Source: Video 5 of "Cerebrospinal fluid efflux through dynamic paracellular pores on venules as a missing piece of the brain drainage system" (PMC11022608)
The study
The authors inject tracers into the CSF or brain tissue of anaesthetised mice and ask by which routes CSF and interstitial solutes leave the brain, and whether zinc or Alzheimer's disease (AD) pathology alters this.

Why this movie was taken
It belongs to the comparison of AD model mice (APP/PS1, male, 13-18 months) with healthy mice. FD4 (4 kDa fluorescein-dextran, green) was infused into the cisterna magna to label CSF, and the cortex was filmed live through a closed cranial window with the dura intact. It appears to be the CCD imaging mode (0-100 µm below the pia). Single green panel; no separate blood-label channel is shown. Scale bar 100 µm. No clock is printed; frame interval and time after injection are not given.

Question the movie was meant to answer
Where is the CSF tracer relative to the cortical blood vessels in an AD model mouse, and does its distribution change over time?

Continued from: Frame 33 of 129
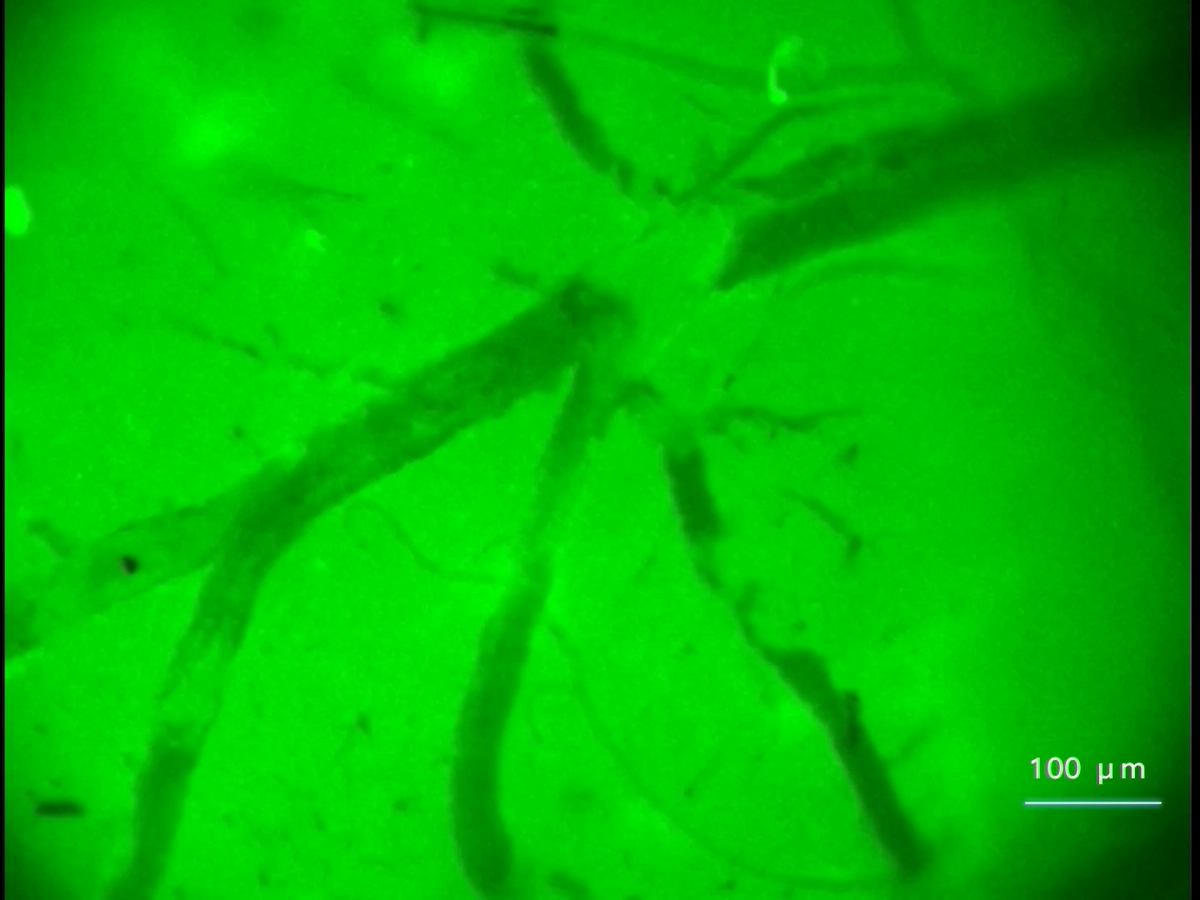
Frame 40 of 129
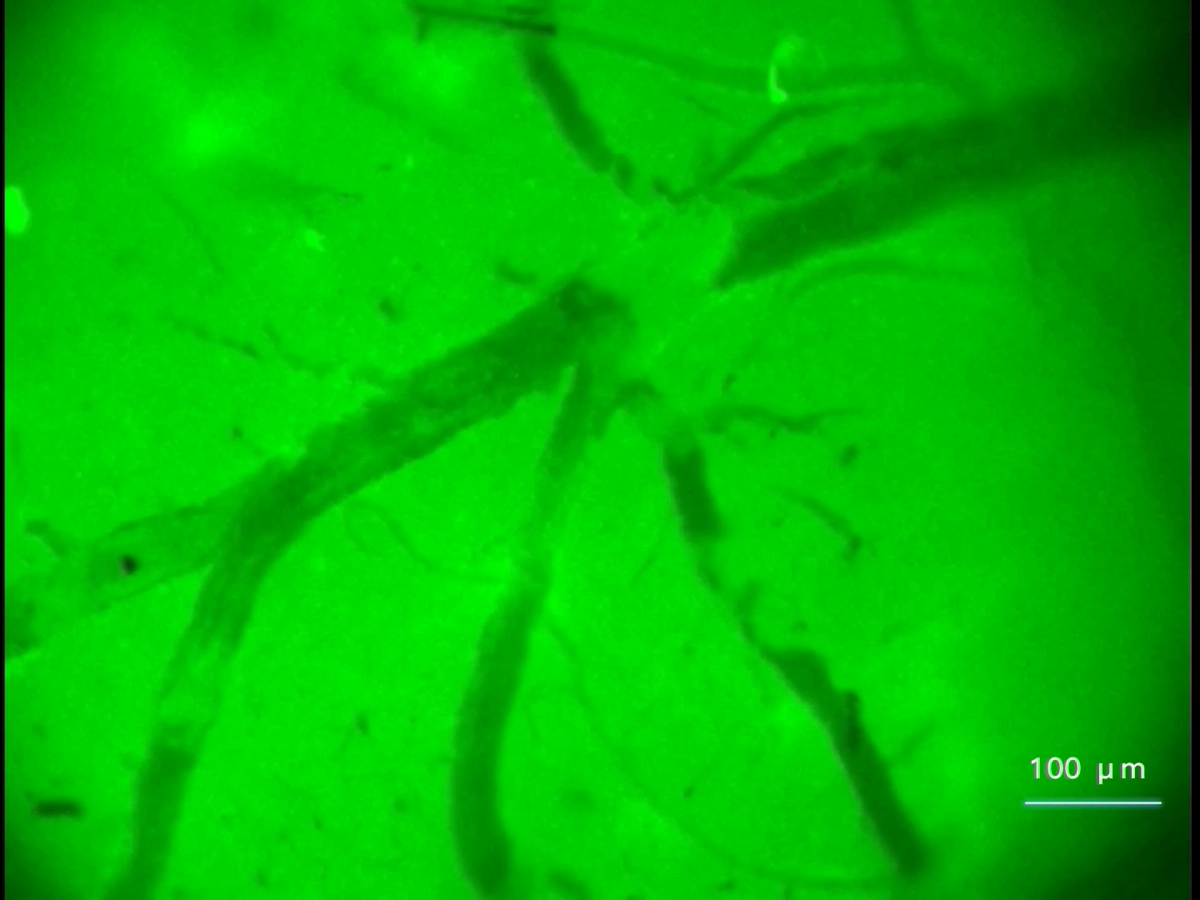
The trunk's blood still moves toward the confluence but more slowly, gaining just over 1 µm across two new images, compared with nearly 2 µm per image at the start. Part of the slowing is the nearby tissue relaxing back after its small shift. FD4 gathers in no new perivascular sleeve, and vessel calibres hold.

In the lower trunk, the column on the far side of the break starts with a paler cap before darkening, and that two-step edge stays put. The graded edge could be a thinner layer of red cells where the lumen becomes shallow, or tracer shading the end of the column. The faded stretch of the middle branch does not change measurably.

A compact dark fleck in or over the pale side branch stays fixed relative to the tissue. The other movie of this field shows it in the same place, so it is probably debris, pigment or a cell attached outside the stream rather than a red-cell clump.

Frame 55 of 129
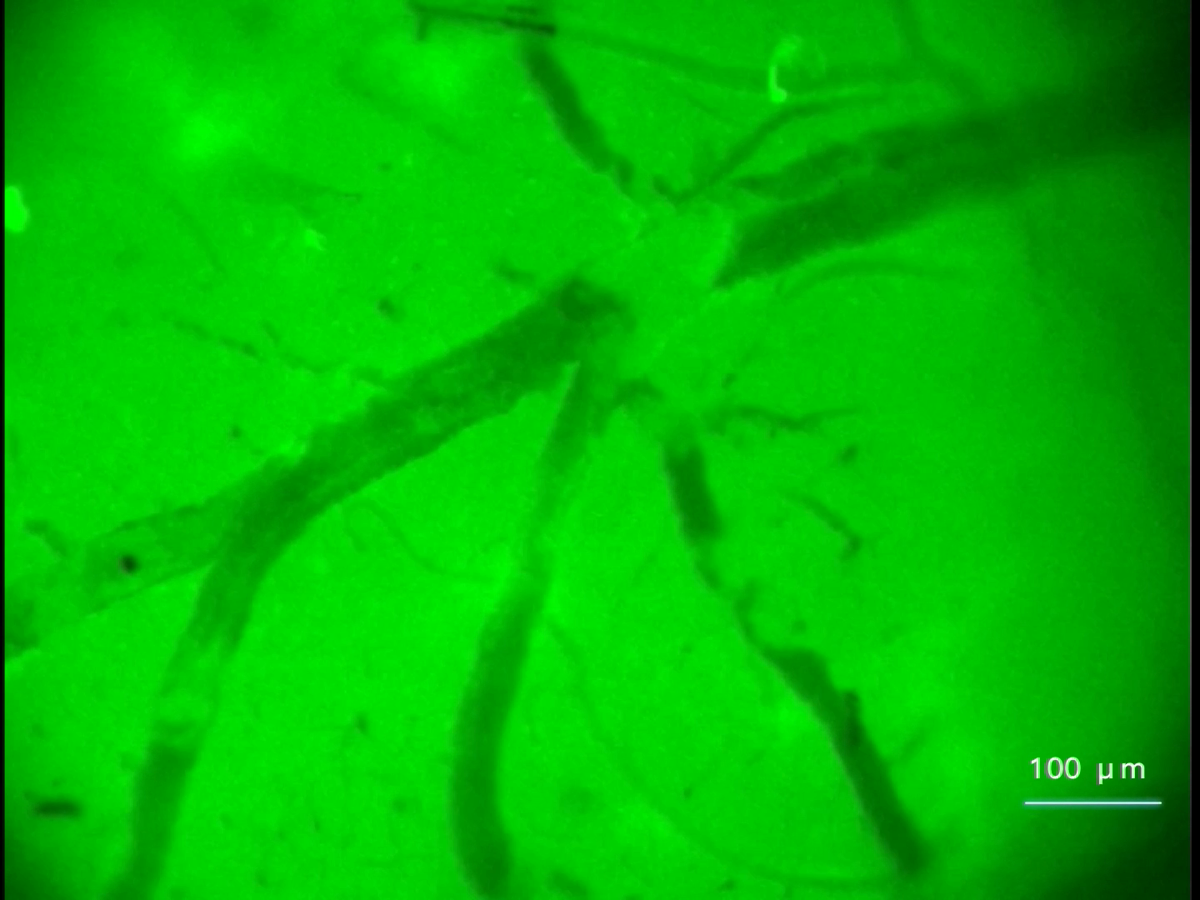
The trunk's blood keeps creeping toward the confluence, by nearly 3 µm here. Its patches change shape a little as they move, so the column looks more uniform in places. On the far side of the lower-trunk break, the paler cap resolves into a narrow, curved dark band with a paler strip beside it, while the main column's edge stays put. This probably reflects a thin red-cell layer being redistributed at the edge, although the settling of nearby tissue could contribute.

A local tracer change begins at the large upper vessel. The bright cap against its blunt end enlarges by about a quarter, while the gap beside it keeps the same brightness, and the bright side of the column's edge recedes by a micrometre or so. Tracer-bright fluid may be taking the place of red cells there, or the thinning column may simply be uncovering signal beneath or above it. FD4 between the vessels shows no local clearance, no sleeve forms and calibres hold.

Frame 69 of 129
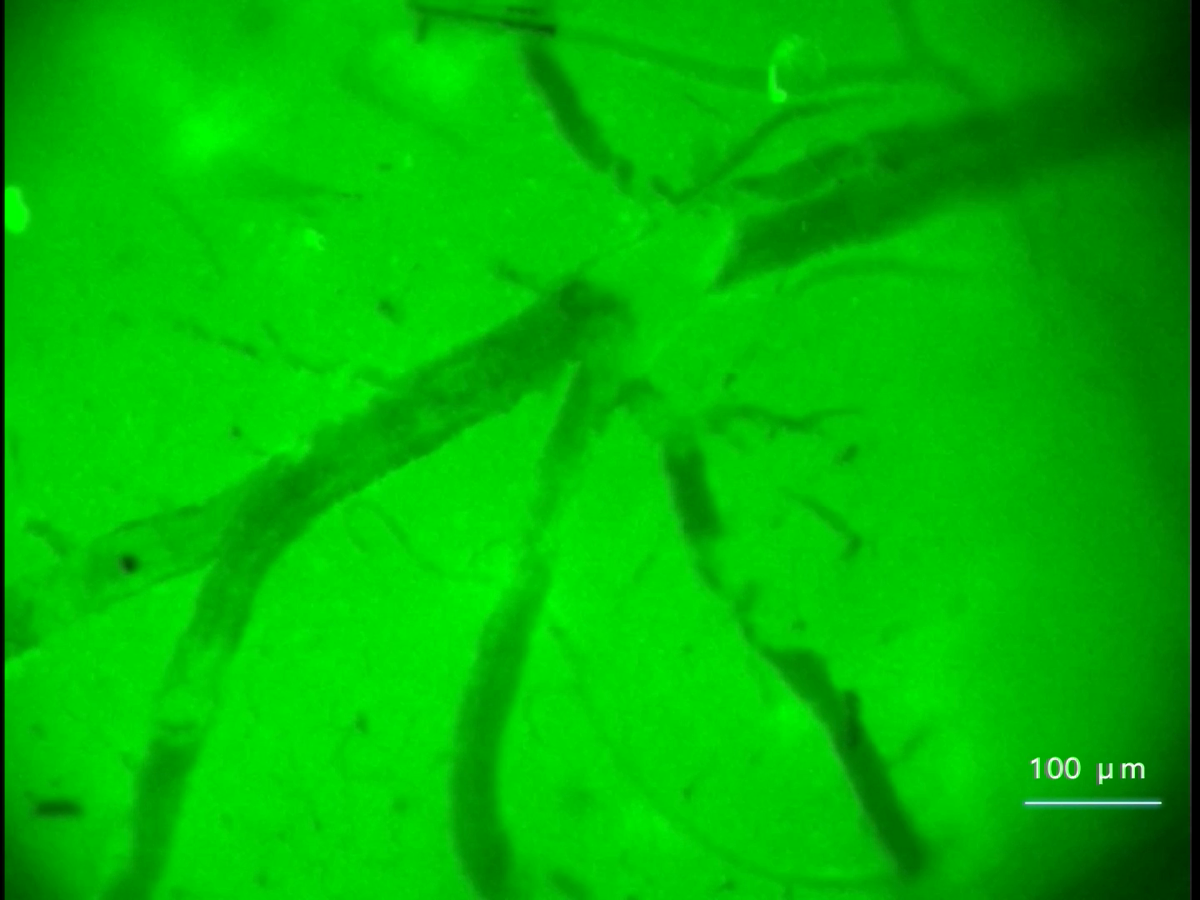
The vessels' contents continue toward the confluence: the trunk's core gains about 3 µm, and the middle branch's dark strand carries its pattern the same way, probably by around 6 µm. A pale notch on the strand's trunk-facing side shifts with that motion, so the local thinning is a pale patch being carried along rather than red cells settling out of a stagnant segment. The neck beside the shoulder keeps its brightness, and the wider column does not retreat.

At the large upper vessel, the bright cap enlarges further while the gap next to it does not change. This fits tracer-bright fluid following the end of the red-cell column, but an uncovered layer outside the lumen would look alike.

The curved band at the lower-trunk break persists. No perivascular sleeve or calibre change appears, and the right-hand branch remains still.

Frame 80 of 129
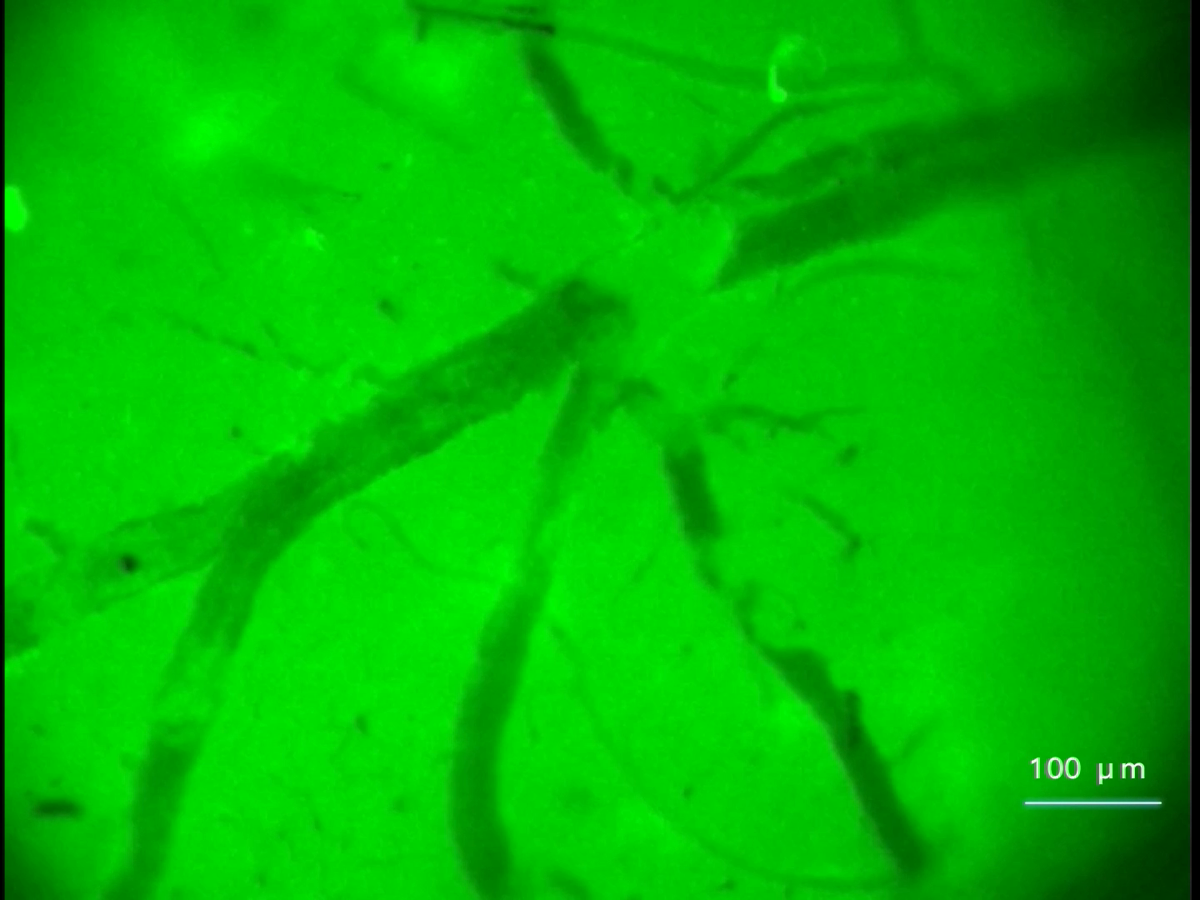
Blood in the trunk moves another 2 µm or so toward the confluence, and the middle branch's strand follows in the same direction. The strand looks more continuous by the end because its pale notch has been carried farther along, not because red cells have drifted back. The wider column beyond the shoulder keeps its edge while its texture moves slowly toward it, so red cells are probably entering the narrow stretch as others leave.

On the far side of the lower-trunk break, the curved band and the main column begin to merge as the paler strip between them fills in. This could be red cells arriving from upstream, although a small focus change could blur the two together. The break itself stays pale.

The bright cap at the large upper vessel holds the larger size it had reached. FD4 shows no new perivascular sleeve or local clearance, and its presence inside the lumen remains unproven.

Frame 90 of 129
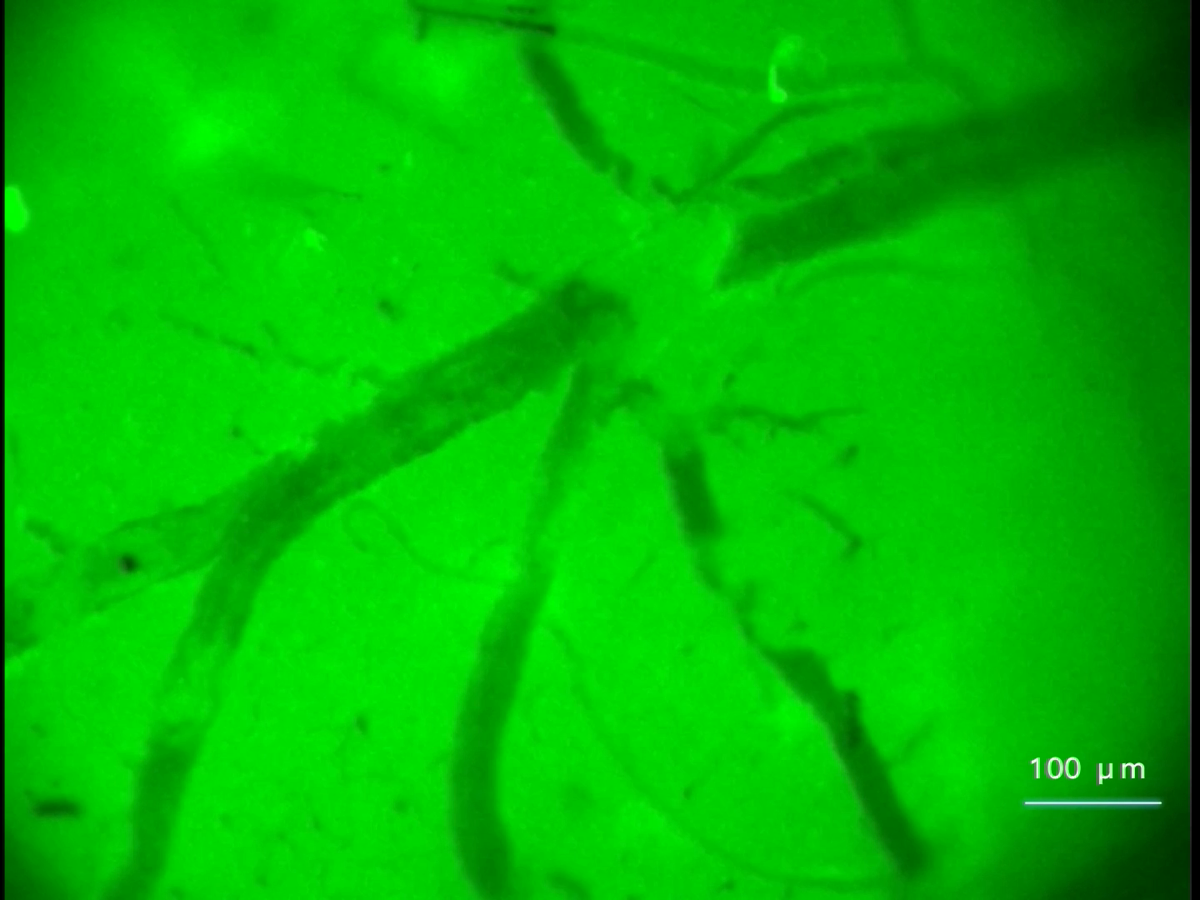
The blood keeps its slow, one-way motion: the trunk's core gains nearly 3 µm toward the confluence and the middle branch's strand probably a little more. The strand's changes in width and darkness accompany this transport and have a steady direction, so they are not merely flicker. In the large upper vessel, faint texture moves the other way relative to the gap, out along the vessel and away from the confluence. Together these directions describe tributaries draining into a larger vessel, as venules do.

The bright cap at that vessel's blunt end grows again. If blood leaves along the upper vessel, the cap lies on the upstream side of its visible column, where tracer-rich plasma could be following red cells; tracer outside a thinning column could look the same.

The hairpin process becomes somewhat clearer through a slight focus change. The lower-trunk break stays pale, no perivascular sleeve forms, and FD4 is not shown to be in the lumen.

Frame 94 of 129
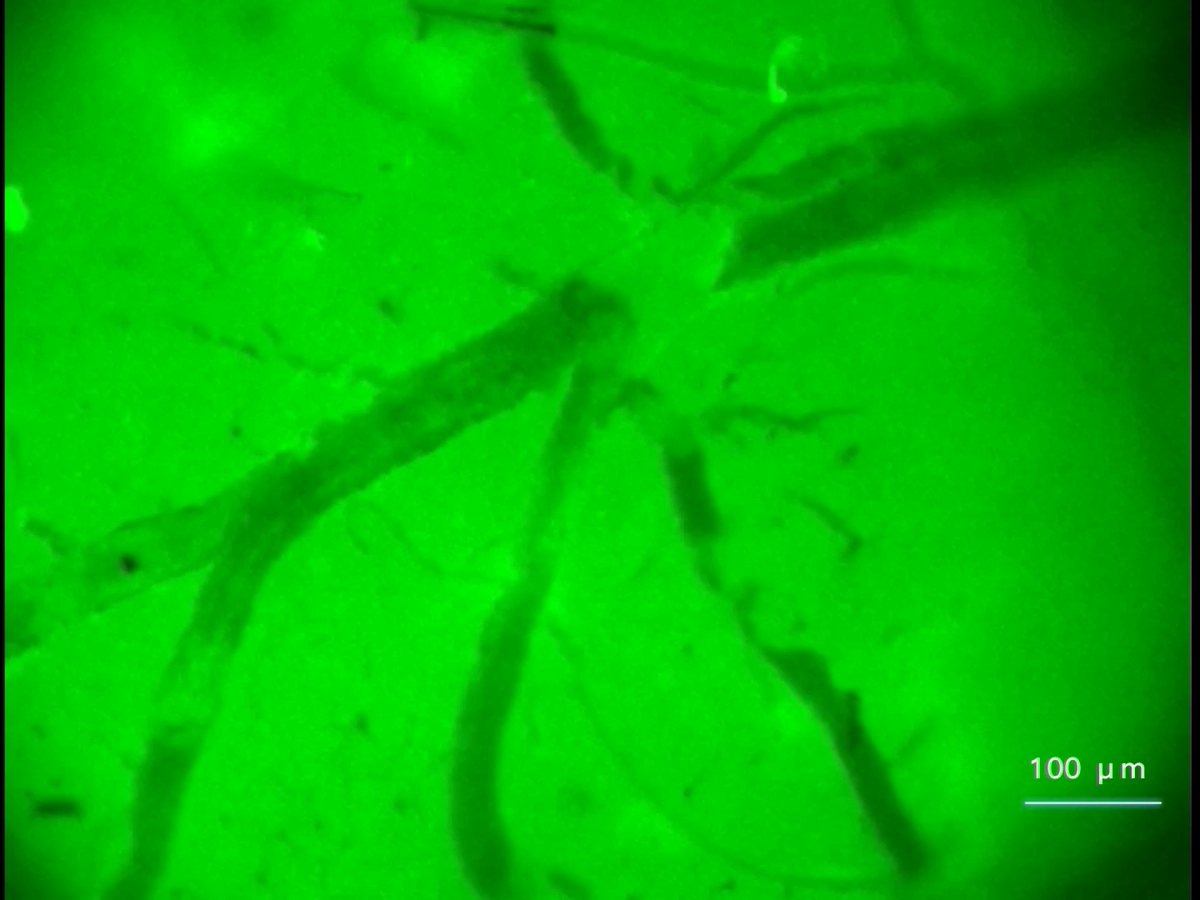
In this short interval, the trunk's blood moves by little more than half a micrometre toward the confluence, and FD4, vessel calibres and the breaks do not change visibly. The slight dimming is field-wide. The hairpin process softens by the end while the middle branch's strand and shoulder keep their shape, so a small focus shift is enough to explain it.

The slowness itself is informative. Pial red cells in mice can move at millimetres per second, and one intravital study recorded 150 frames per second to follow velocities up to 8 mm/s [PMC3074458]. Here the same patches can be followed across the whole series at roughly 1 µm per new image. Even at 150 images per second that would be only 0.15 mm/s, so flow is probably strongly slowed unless the movie was taken faster than seems likely. Vascular disease, anaesthesia, the window preparation or failing circulation could each cause this. The movie cannot assign it to amyloid or show FD4 entering the lumen.

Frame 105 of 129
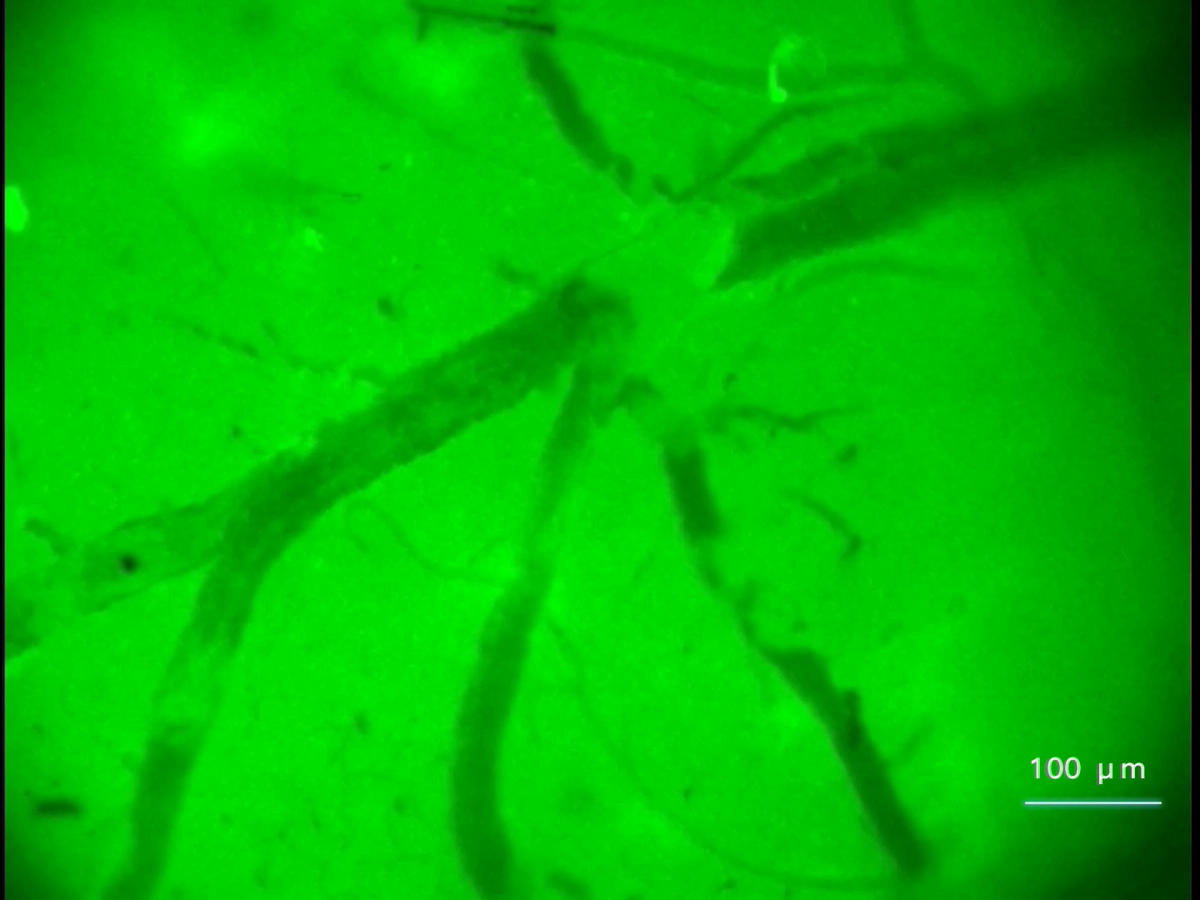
The vessels now separate into moving and still ones. The trunk's blood gains about 2 µm toward the confluence, and texture in the large upper vessel moves away from it by a similar amount, while the right-hand branch does not move at all. Its short, blunt dark segment stays separate from the wider column farther along, joined only by a thin dark strand. The other movie of this field shows these pieces in the same places even though the trunk's blood column is complete there. This branch therefore probably holds clotted or stagnant red cells, and its state need not match that of the trunk.

The bright cap at the large upper vessel enlarges further, and the bright side of the column's edge recedes slightly, while the gap beside it stays constant. This local change fits tracer-bright fluid replacing red cells, or a layer being uncovered.

The hairpin process becomes clearer through a small focus shift. FD4 forms no new sleeve and clears nowhere locally.

